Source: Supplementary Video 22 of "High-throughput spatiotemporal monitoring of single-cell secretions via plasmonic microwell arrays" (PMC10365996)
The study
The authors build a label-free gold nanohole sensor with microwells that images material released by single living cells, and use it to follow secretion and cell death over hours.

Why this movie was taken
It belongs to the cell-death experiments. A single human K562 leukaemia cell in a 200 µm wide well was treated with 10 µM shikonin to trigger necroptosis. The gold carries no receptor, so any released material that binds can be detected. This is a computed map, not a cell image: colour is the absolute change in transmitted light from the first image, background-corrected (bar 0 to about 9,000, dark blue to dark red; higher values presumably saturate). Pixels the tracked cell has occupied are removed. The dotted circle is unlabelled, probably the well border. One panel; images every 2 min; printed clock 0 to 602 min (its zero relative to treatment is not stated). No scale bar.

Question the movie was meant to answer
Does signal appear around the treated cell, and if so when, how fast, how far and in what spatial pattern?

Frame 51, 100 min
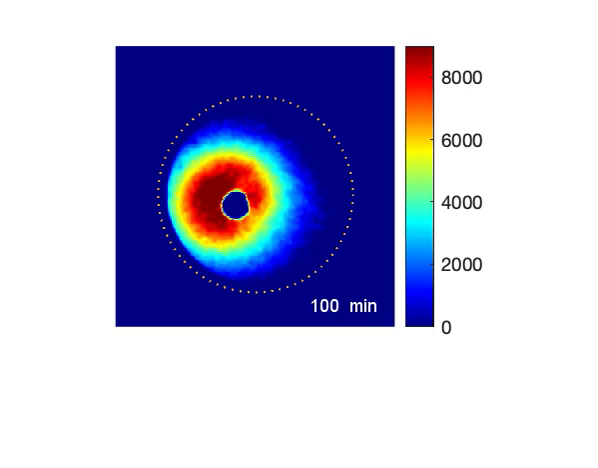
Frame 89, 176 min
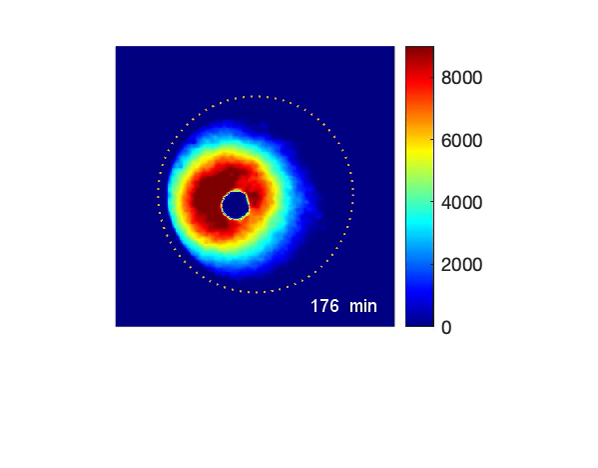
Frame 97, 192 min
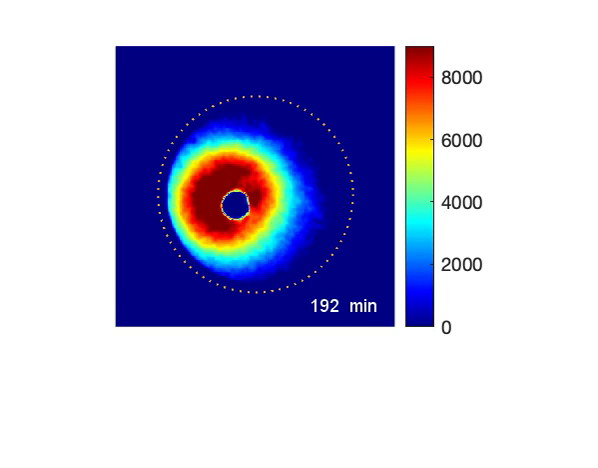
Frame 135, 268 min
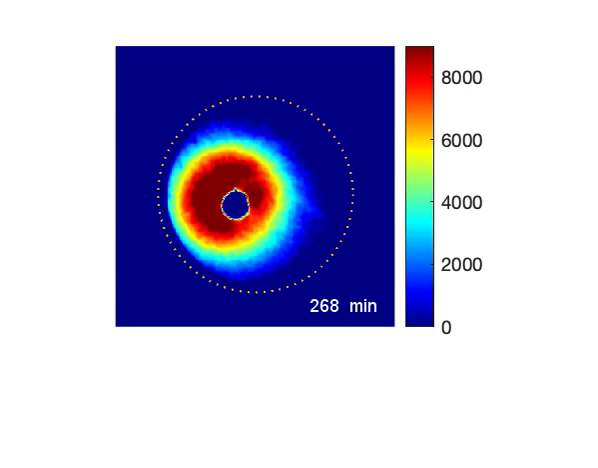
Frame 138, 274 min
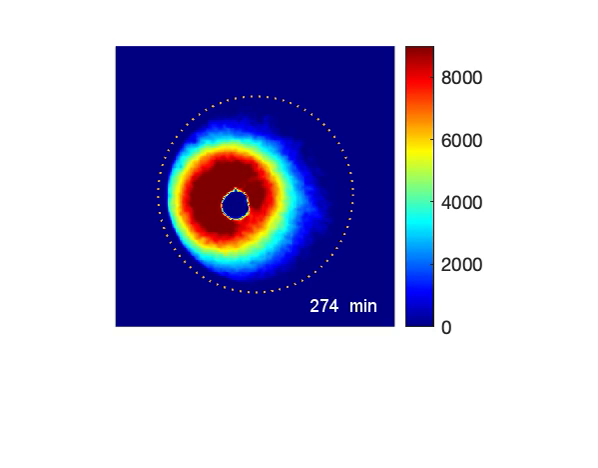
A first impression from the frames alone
One-sided second release phase lasting hours after the burst. Seen: after the burst, unsaturated gold above and toward the well centre keeps gaining until about 480 min, about 60–75% at 50–66 µm after allowing for baseline shifts. Gold at similar starting levels beside the wall hardly changes. A uniform lamp or baseline drift should act on both sides. Lateral image drift should move the steep wall-side edge, which stays put. Site saturation alone does not explain it, because gold at matched levels gains on one side only. Known: in other cells, necroptotic HMGB1 release has burst and sustained modes (PMC6203740). Inference: the ghost keeps a reservoir that leaks through a directional opening, possibly nuclear or organelle contents. A second shikonin-treated cell from the study that only burst suggests cells differ in this.

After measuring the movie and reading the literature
Signal around burst cells grows on one side
After each of two drug-killed leukaemia cells burst, the signal left on the surrounding gold shifted for hours toward the side away from the nearer wall, including around a cell described as only bursting, so the sidedness cannot be read as evidence of a directional hole in the dead cell, and its cause is untested.

A K562 cell treated with shikonin ruptured at 20-22 min and coated the gold around it within minutes. The first reader saw the coat keep growing for hours on one side. That is real in this cell. At 58-66 um from the ghost, gold above and toward the well centre gained 62-68% by about 480 min; gold beside the near wall gained 0-12%. The paired bright-field movie, which has no colour ceiling, agrees at moderate and high starting levels, though at low levels the two halves gain equally. Image drift is negligible.

The late phase itself is not new: the paper plots it for this very cell (Fig. 5f) and reports it in its necroptotic population. The sidedness is not reported; the paper suggests a symmetric pattern.

Does sidedness show that the dead cell leaks through a directional opening? No. In 2 of 2 necroptotic cells available, the signal shifts away from the nearer wall, and one of them has no net late gain. In that burst-only cell, gold 25-50 um from the ghost gained about 20% on the centre side and lost 5-8% on the wall side, while the total stayed nearly flat. The shift begins straight after the burst in both, at 453 and 560 counts per hour, and slows; in the main cell it has stopped by about 420 min. It is therefore separable from the gradual release.

I favour an effect of the cell's position in its well, such as redistribution or depletion beside the wall, at about 40%. The key test is divided. Fractional change points close to the well centre in both cells (37 against 28 degrees; 83 against 69). But with starting level and radius controlled, the axis in the main cell moves to 100-107 degrees, far from the centre. Adding wall distance instead fits that cell best (R2 0.97), yet wall distance and direction are partly the same variable in a single cell. Absolute gain points nearly the same way in both images (76 and 81 degrees), so a cause fixed to the instrument, optical or fluid, is a serious rival. Abrupt bright-field steps copy the plume, although the corrected map difference shows none. In the burst-only cell, starting level and radius alone explain over 80% of the variance.

So the pattern is measured and the cause is not. No cell-free or fixed-cell well is available, and the released material is unidentified. The deciding test is to plot late change against bearing to the well centre in all 34 necroptotic wells: position predicts the centre, the instrument predicts one image direction, and an opening predicts random bearings.

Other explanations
Optical, calibration or image-fixed cause (illumination or spectral change, slow fluid drift in one direction), about 30%. For: absolute-gain axes are similar in image coordinates in both cells (C 76 at the end, B 81); bright-field steps mimic the plume (correlation 0.85-0.88 in size with the later gain map). Against: the map's centre-minus-wall difference shows no steps; uniform offsets cancel in it; fractional axes differ (37 against 83). Untested in cell-free wells.
Directional opening in the ghost, about 15%. For: late gain is one-sided at some matched levels; in C a fixed direction fits as well as many models; the controlled axis in C is not at the centre. Against: 2 of 2 cells shift away from the wall, one with no net late gain, and the shift starts immediately after the burst. No pore is visible.
Site filling or recoil from the burst-heavy side, about 15%. For: in B level plus radius explains 82-87% of variance, and the opposite-of-burst bearing (76) is as near the axis as the centre is. Against: in C level plus radius explains only 40-50% in the map (64% in bright-field), and the fractional axis is 54 deg from the opposite of the burst.
Drift or colour ceiling, under 3%.

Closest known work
Nearest: PMC10365996 (source, opened): same cell, same gradual phase, called symmetric. New here: the late shift is one-sided in 2 of 2 cells, including the burst-only one.
PMC6203740 (opened, passages): burst (7.1 min) or sustained (109 min) HMGB1-mCherry release from necroptotic cells, sustained mode needing CHMP4B. Same: two durations. Differs: tagged protein; no direction analysis in the passages I read.
PMC12021086 (opened, passages): nanohole vector maps of brief asymmetric IgM secretion from living cells.
PMC5923285 (abstract; passage search gave only methods): second cytokine wave in necroptosis, no spatial data in what I read.
PMC6481738 (abstract only): modelled diffusion of single-cell lysate from hydrogel microwells.

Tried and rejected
Lateral drift. Colour ceiling. Display or lamp scaling: bright-field steps of about 2 grey levels survive normalisation, but no step in the map difference. Level plus radius alone: rejected in C (R2 0.40-0.50), largely sufficient in B (0.82-0.87). My first claim that the axis simply tracks the well centre: withdrawn, since level and radius control moves it to 100-107 deg in C. The rest period as gain cancelled by loss: not kept; in frames 15-33 the map total rises slightly and the centre side is noisy (-10+/-215 then 618+/-248 counts/h). Short-interval control: ratio amplitude only 0.01 in C and B, though in B it already points at 84 deg. Farther out in B (66-78 um) the centre side does not gain (-2%) and the wall side loses 19%. Hybridoma control unusable.

